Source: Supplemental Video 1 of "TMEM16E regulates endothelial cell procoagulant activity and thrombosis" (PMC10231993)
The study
The authors ask how endothelial cells expose phosphatidylserine (PS), a lipid that supports clotting, on their outer surface, and what this contributes to clotting. They use cultured human endothelial cells and a laser-injury thrombosis model in living, anaesthetised mice.

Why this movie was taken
It is part of the basic description of the injury model. A cremasteric arteriole is injured with a laser and filmed by intravital microscopy. The matching figure uses wild-type mice; the movie legend mentions no drug treatment. Injected probes: annexin V-Alexa Fluor 647 reports externalised PS (red), anti-CD42b-DyLight 405 reports platelets (blue), anti-fibrin-DyLight 488 reports fibrin (green). They are overlaid on a greyscale view of the tissue, in a single panel. The methods give 2 frames per second, starting before injury and continuing for 180 s after it; the printed clock runs from 0 to about 3 min 29 s. The moment of the laser pulse is not labelled in the frames supplied. Scale bar 10 µm.

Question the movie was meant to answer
After laser injury, where and when do the PS, platelet and fibrin signals appear, and how do their positions compare?

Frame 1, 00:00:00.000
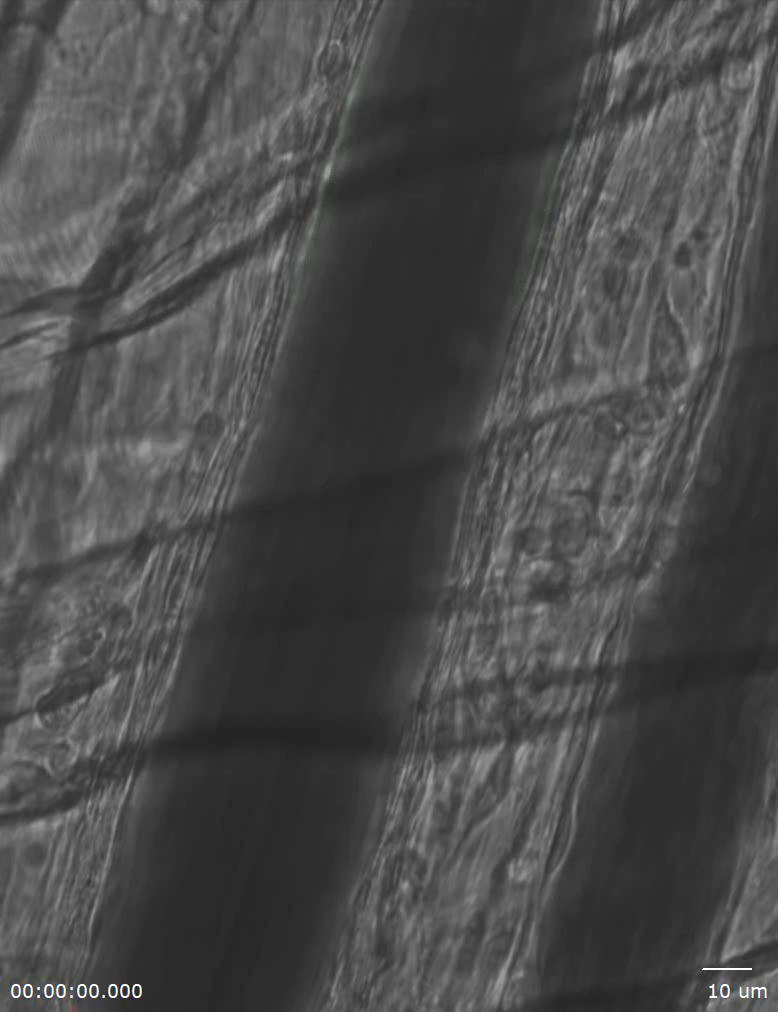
The endothelium of this cremasteric arteriole is keeping blood fluid, and the vessel appears to be in its resting state. Its lumen, roughly 45 µm across, is darkened by haemoglobin in densely packed red cells, and faint lengthwise streaking fits blood flowing too fast to resolve single cells. The fine parallel lines on each side are the vessel wall, where endothelium lies inside smooth muscle and connective tissue. Striated cremaster muscle lies outside it, and a second blood-filled vessel, possibly the paired venule, runs alongside.

In resting cells generally, flippases hold PS on the inner membrane leaflet, and the endothelium restrains both platelets and thrombin. Injury can raise cell calcium, activating scramblases that expose PS. Clotting-factor complexes assemble on that surface and generate thrombin, which makes fibrin and activates platelets. Both endothelium and activated platelets can supply PS, so the laser injury tests whether annexin V binding follows the CD42b-marked platelets or lies elsewhere, such as along the wall, and where fibrin forms relative to each.

No focal annexin V, platelet or fibrin deposit is visible on the wall. The barely detectable anti-fibrin tint along its upper part is probably background, so this frame serves as the baseline, apparently before injury.

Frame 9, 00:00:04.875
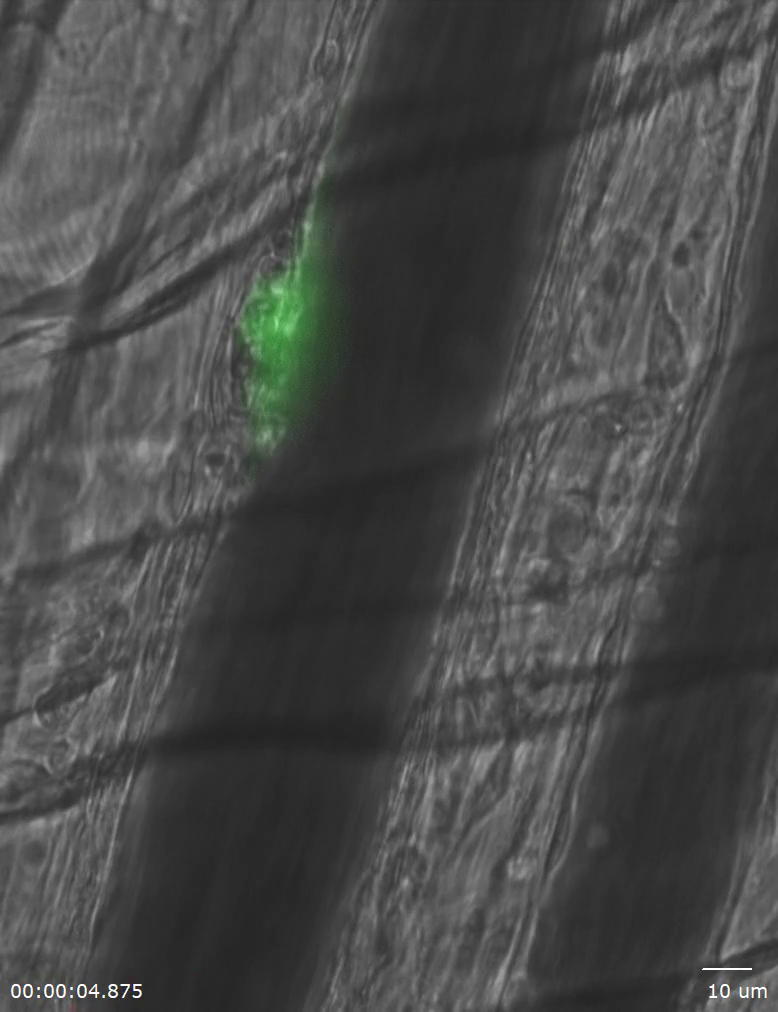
The laser has injured one side of the arteriole, and the signal that appears with the wound is more likely a by-product of the pulse than fibrin. The wall is still intact at 3.3 s. By 4.3 s its parallel layers are disrupted and pushed outward, so the pulse fell between these times, confirming the first frame as pre-injury. The anti-fibrin channel is already bright in that first injured image and roughly doubles by 4.9 s, filling the damaged pocket, reaching along the wall and fading into the lumen edge. The opposite wall stays unmarked and the lumen remains open.

Fibrin forms only after thrombin has been generated and its product has polymerised, so a strong deposit within a second would be surprisingly fast. A companion recording from the same study, in which platelet aggregation was blocked, shows a similar flash at its own laser pulse. Fluorescence or scattered light from the pulse is therefore the likeliest source, with antibody leaking into the torn wall as an alternative. No annexin V or CD42b signal is evident yet, though annexin V needs time to bind and small amounts of PS may be below detection.

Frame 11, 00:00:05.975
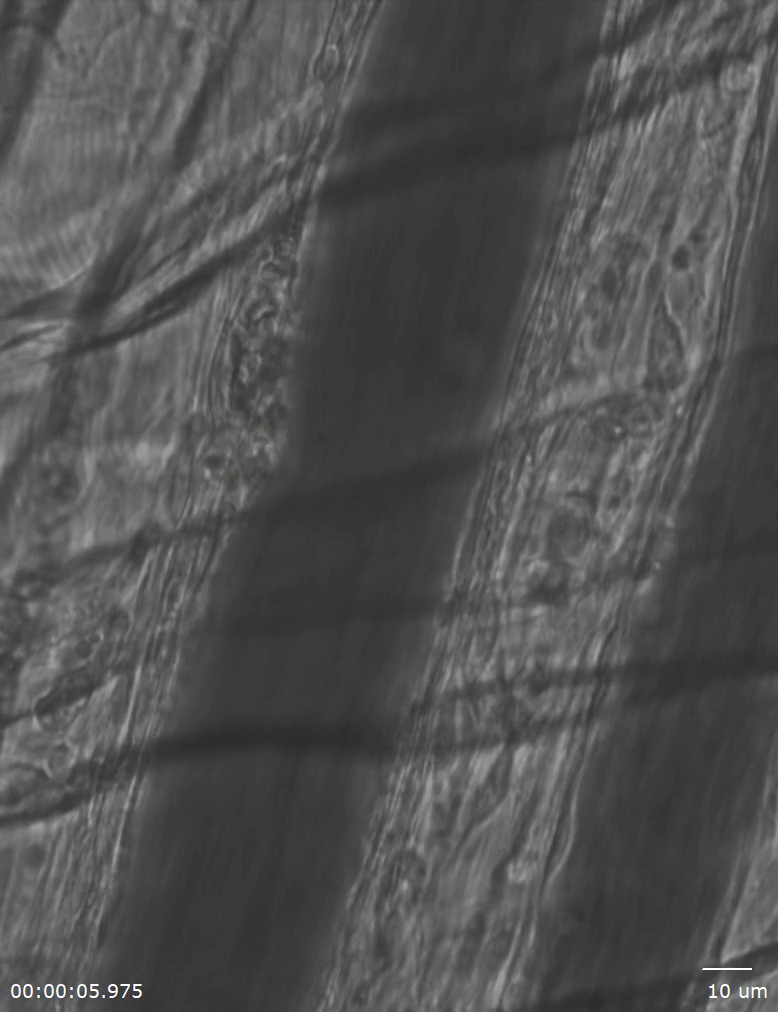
The injured arteriole wall keeps its structural damage, but the anti-fibrin-channel signal is gone about a second later, so it was not a lasting fibrin deposit. A crosslinked mesh would not dissolve that fast. Embolism could strip material from the lumen face, but it would not also empty the torn pocket and clear the wall above it. The whole image is blank at 5.4 s and returns slightly brighter, so the imaging light was disturbed around the pulse. The companion recording passes through the same sequence of flash, darkened image and unmarked wound, which further favours a laser-linked artefact.

The wound itself persists: disordered, refractile material, perhaps swollen or dying wall cells mixed with trapped blood cells, fills the pocket between the lumen and the outer wall layers. Blood still fills the lumen, and the opposite wall looks intact. A barely detectable CD42b-like tint at the lower end of the injury could be the first platelets tethering, but it needs to persist to count. No annexin V signal is evident, so PS exposure remains undetected.

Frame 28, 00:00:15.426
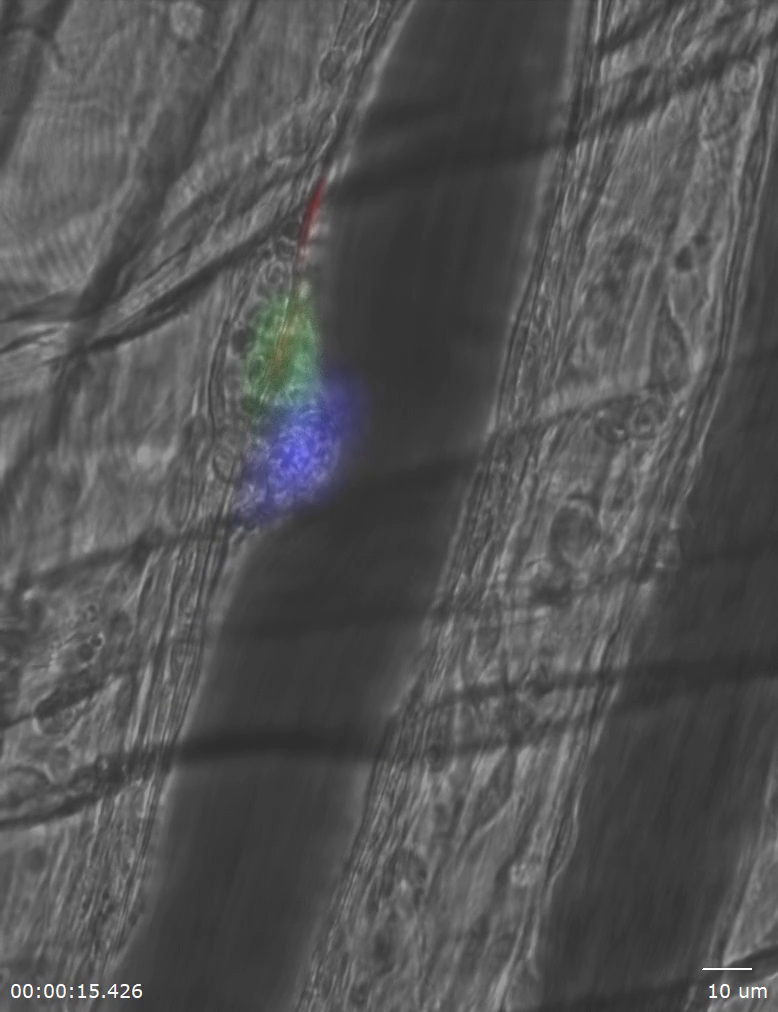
The injured arteriole has already built and lost one platelet mass and is building another, beside separate fibrin and PS zones. CD42b-marked platelets come first. They are tethered at the wound's lower end by 6.5 s and form a compact mass along the wall, which slides about 20 µm between 7.6 and 8.8 s and has left the field by 9.3 s. This is an early embolus, probably shed before adhesion stabilised, and its path shows that flow runs toward that end. A smaller patch then regrows on the wound face and bulges into the lumen.

Fibrin signal appears beside this patch at about 9 s and, unlike the early flash, persists and fills the pocket, so thrombin is probably active there. Annexin V is detectable by about 10.4 s as a thin line that brightens and lengthens along the luminal wall beyond the fibrin, away from platelets, with a fainter streak inside the fibrin. This placement favours injured endothelium as the PS source, although activated platelets can shed CD42b. Probe binding takes time, so PS exposure may have preceded fibrin.

The smooth muscle is also starting to contract: about 60 µm upstream, the lumen narrows from roughly 40 to 31 µm.

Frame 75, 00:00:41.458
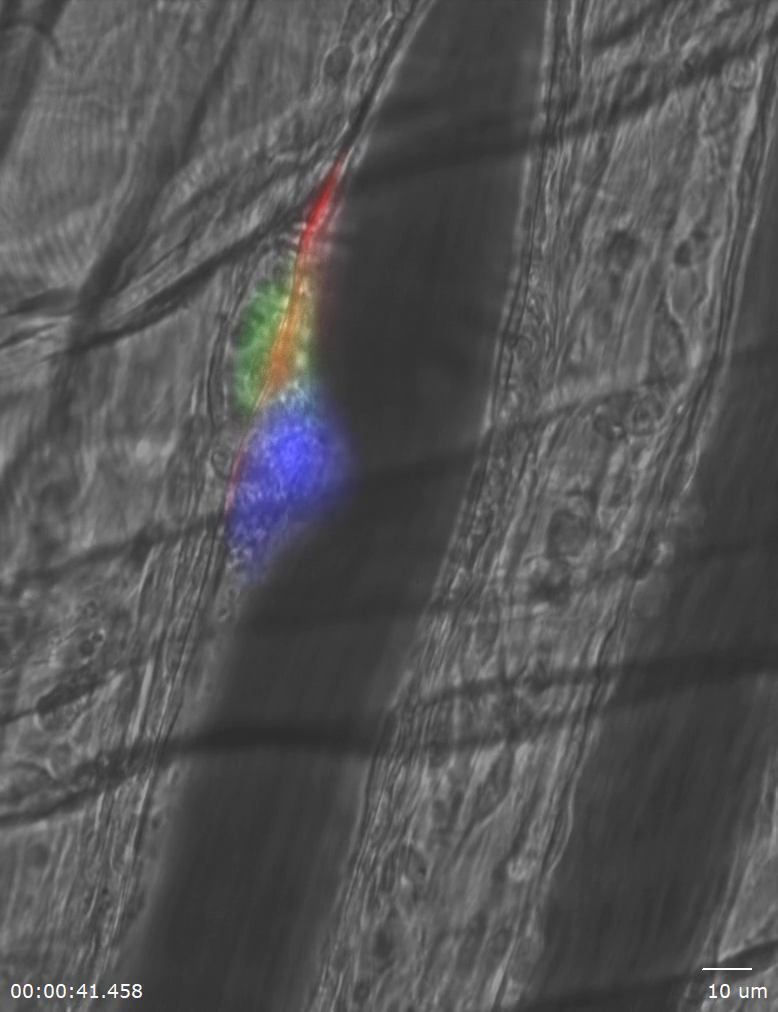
The second platelet mass breaks away and another rebuilds, while the PS and fibrin zones stay attached to the injured wall. Between 16.5 and 17.1 s almost all CD42b signal leaves, so this mass probably embolised before its adhesions matured. Platelets are back at the same site from about 22 s and accumulate steadily into a larger, denser mass with a tail toward the downstream side, so the wound still recruits them.

Annexin V brightens, thickens and lengthens upstream even through the platelet-free gap. A separate thin streak appears behind the returning platelets, on their wall side. This strengthens the case for injured endothelium as the main PS source, though residual platelet membrane cannot be excluded. Fibrin signal in the pocket nearly triples after the platelets leave, consistent with local thrombin acting beside the PS surface. Most of the platelet mass remains annexin V-negative.

The arteriole constricts strongly away from the clot. By about 22 s the lumen some 60 µm upstream is down to roughly 22 µm, about 45% below its starting width, and it then holds; narrowing downstream is milder. The companion vessel with platelet aggregation blocked also constricts by about a third, so the injury itself probably triggers the smooth muscle.

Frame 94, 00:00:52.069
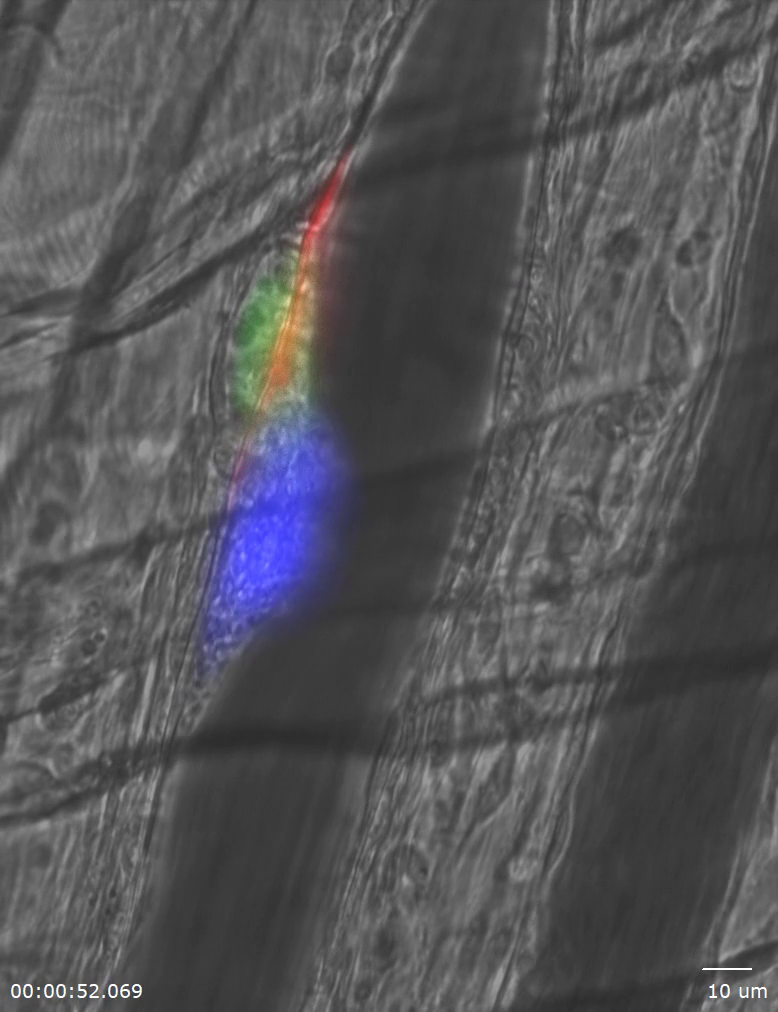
The platelet mass is now growing mainly downstream, while the PS and fibrin zones hold their positions. Over about 10 s the CD42b-marked tail creeps roughly 20 µm further along the wall, and the mass's height into the lumen barely changes. Its brightest part moves the same way as its upstream end pales, so loosely attached platelets are probably being dragged or rolled downstream as new ones join. Fast flow likely limits growth into the lumen, while the sheltered lee favours capture, helped by ADP, thromboxane and thrombin from the wound. The gradual extension strengthens the inferred flow direction, and no large embolus leaves.

Annexin V hardly changes despite this platelet gain: the wall line and the thin streak behind the platelets remain, and the new tail extends past both. Accumulation therefore does not bring matching PS exposure, further favouring a wall source, although poor probe entry into packed platelets could hide some. Fibrin likewise stays in the wound pocket, without detectably following the platelets downstream.

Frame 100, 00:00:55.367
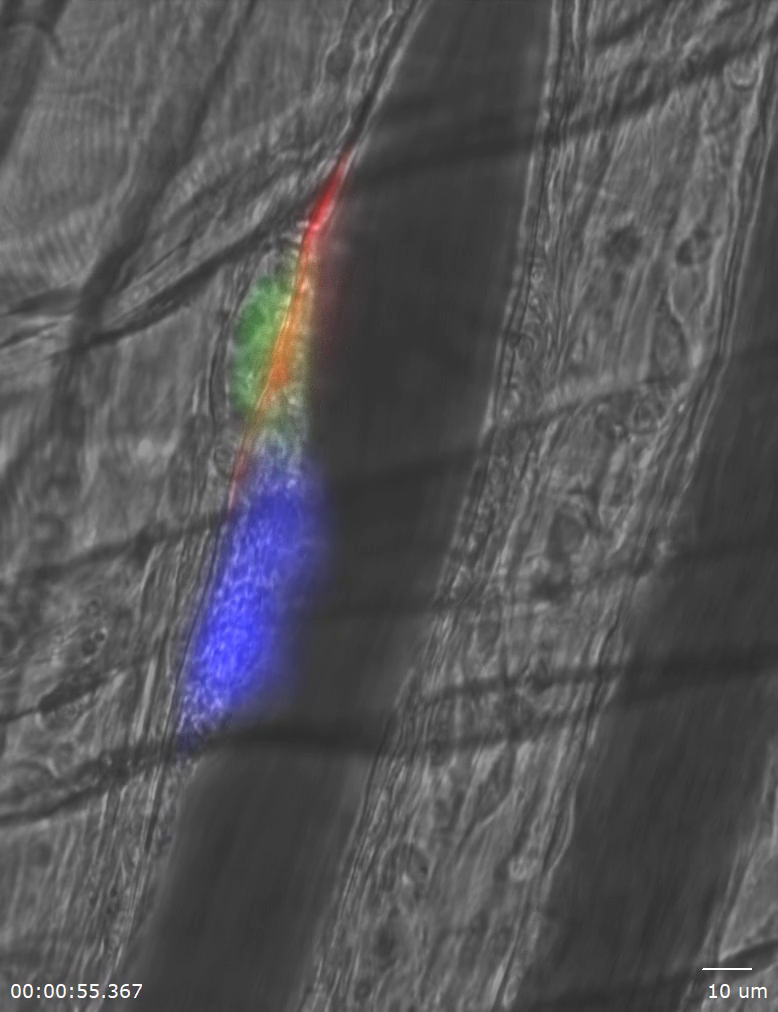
The platelet mass is now sliding downstream as a loosely cohesive body rather than growing. In about 3 s its CD42b-marked tail advances roughly 15 µm and its brightest part shifts by a similar distance, while its upstream end retreats from the fibrin zone and the mass flattens toward the wall. The creep is faster than before, so drag is probably overcoming the bonds to the wall while platelet-platelet bonds, such as fibrinogen bridging αIIbβ3 integrins, largely hold. Movement of only a few µm per second, far slower than arteriolar blood flow normally is, implies that adhesions are still breaking and re-forming. My previous emphasis on downstream growth should therefore shift toward displacement.

The annexin V line and fibrin pocket do not move with the platelets. The thin annexin V streak stays on the wall as the mass slides past it, strengthening the case for a wall-attached PS source. Faint, granular material remains beside the fibrin, possibly platelets anchored more firmly there.

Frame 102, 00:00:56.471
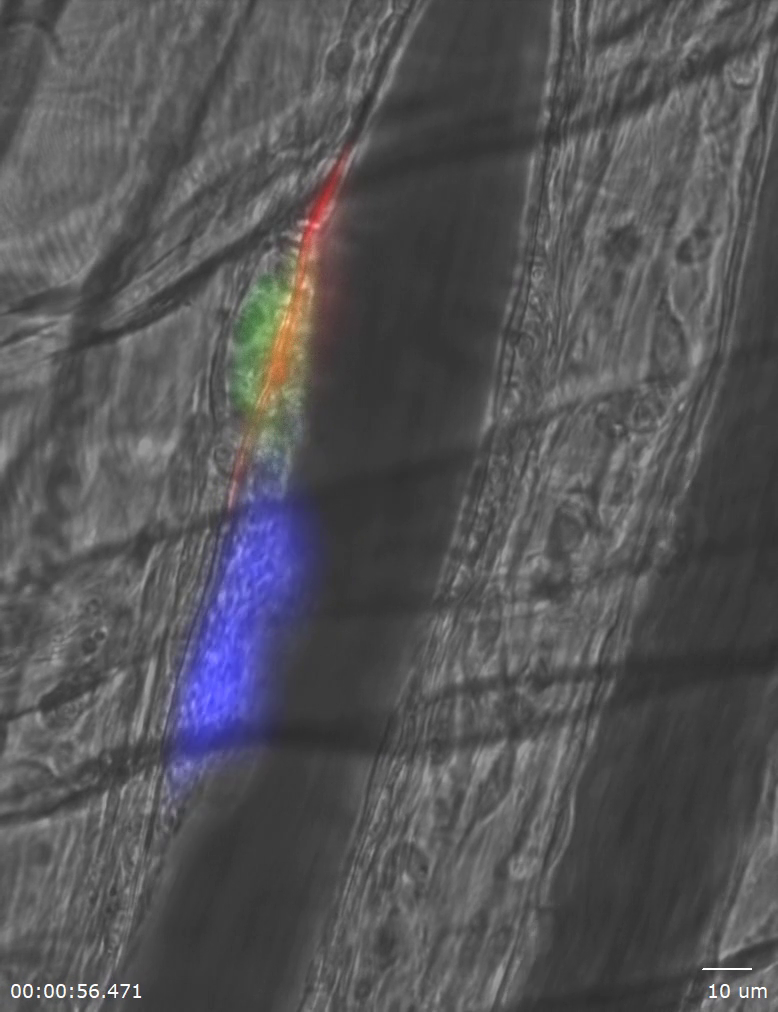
The platelet mass is sliding faster and pulling away from the wound. Its CD42b-marked tail and brightest part advance roughly 10 µm downstream in 1.1 s, about twice the earlier pace and faster in the second half of the interval. This fits progressive failure of the wall bonds: as each one breaks, drag loads the remainder more heavily. The upstream shoulder moves somewhat less, leaving a narrow, dim neck of CD42b signal running back to the fibrin zone, so the mass is probably stretching against a few platelets still anchored there. It remains compact and close to the wall, so platelet-platelet bonds are outlasting platelet-wall bonds, but it has not visibly detached.

The annexin V line and fibrin pocket do not move. The mass now lies largely beyond the thin annexin V streak, leaving that PS surface on the wall. Most of the departing platelets carry no detectable annexin V or fibrin, and so little fibrin may explain their weak anchorage.

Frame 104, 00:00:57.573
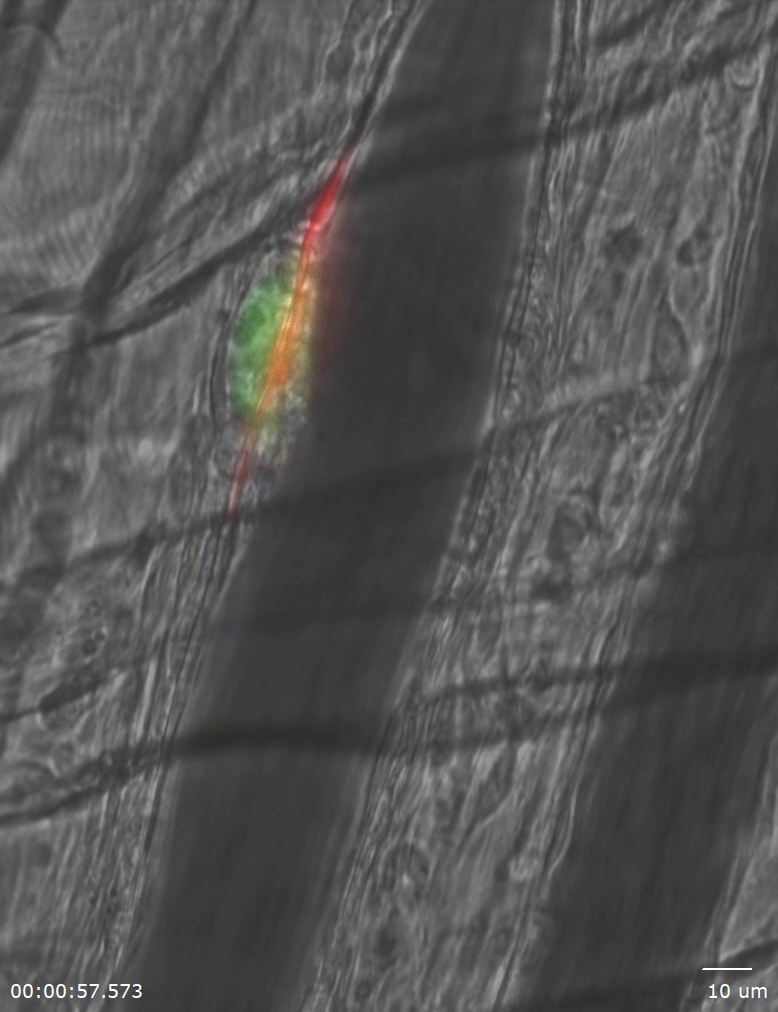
The platelet mass has now embolised, as its last wall bonds gave way. By 57.0 s it had moved another 13 µm or so downstream, more than three times as fast as before, trailing a thin tapered CD42b strand along the wall. Half a second later it has left the field, a trip of at least 80 µm, so it probably joined the bloodstream once released; whether it stayed whole cannot be seen. Dark, red-cell-filled blood now occupies its place, so this is real loss rather than a missing platelet signal.

The annexin V line, its thin downstream streak and the fibrin pocket stay essentially unchanged. As when the previous mass left near 17 s, nearly all platelets go without visibly taking PS or fibrin, the strongest evidence yet here for a wall-bound PS source, probably injured endothelium. Small granular remnants at the pocket's lower edge carry almost no CD42b signal, so they could be wall debris or platelets that shed CD42b, and a minor platelet contribution remains possible.

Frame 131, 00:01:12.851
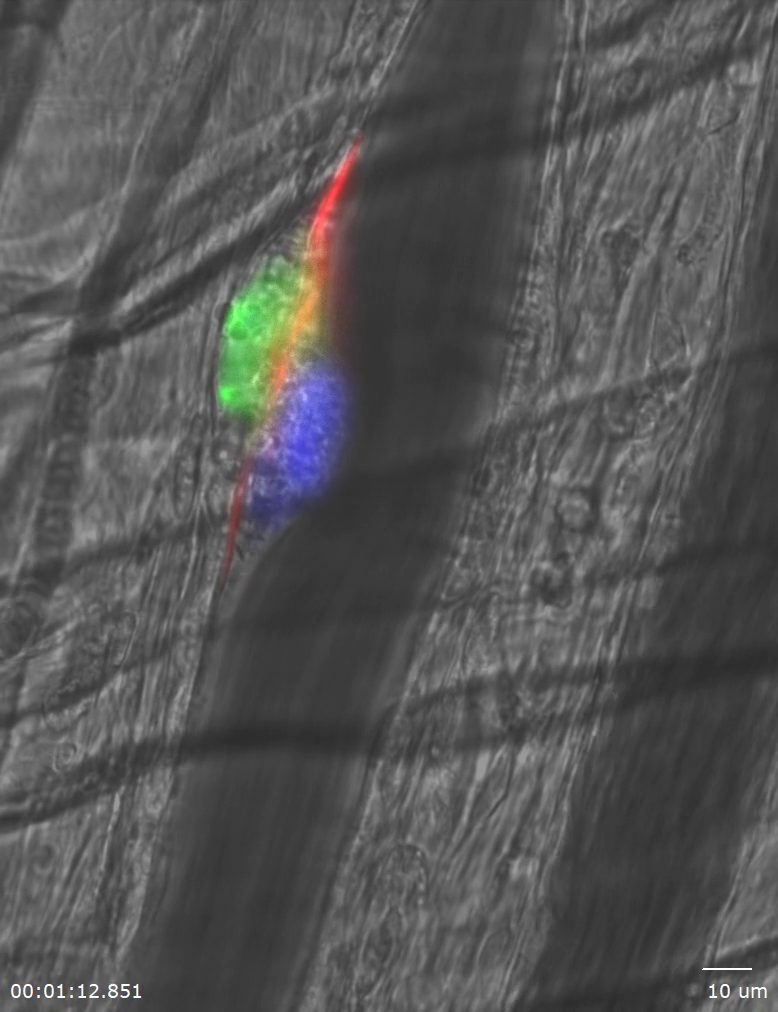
The wound is recruiting platelets again, so embolisation removed the plug but not the stimulus. Within about 3 s of the loss, CD42b signal returns at the downstream edge of the fibrin pocket. By 72.9 s the platelets have built a compact dome some 35 µm long that bulges into the lumen and deflects the blood column. The same site is reused, so its adhesive surface, perhaps exposed matrix with von Willebrand factor, and local agonists such as thrombin probably persist.

Much of the sudden brightening of fibrin and annexin V comes from a focus shift near 62-63 s, which also brings dense fibrin spots into view on the pocket's outer side. After that shift, however, fibrin still rises by about half by 72.9 s, fitting continued thrombin activity. It barely enters the platelet dome, so this plug may also be weakly anchored. The annexin V streak behind the platelets also keeps extending, reaching about 15 µm further downstream than before the shift. More wall cells may be exposing PS, although the departed mass could have left membrane there. Most of the new platelet mass remains annexin V-negative, again separating PS from bulk platelet accumulation.

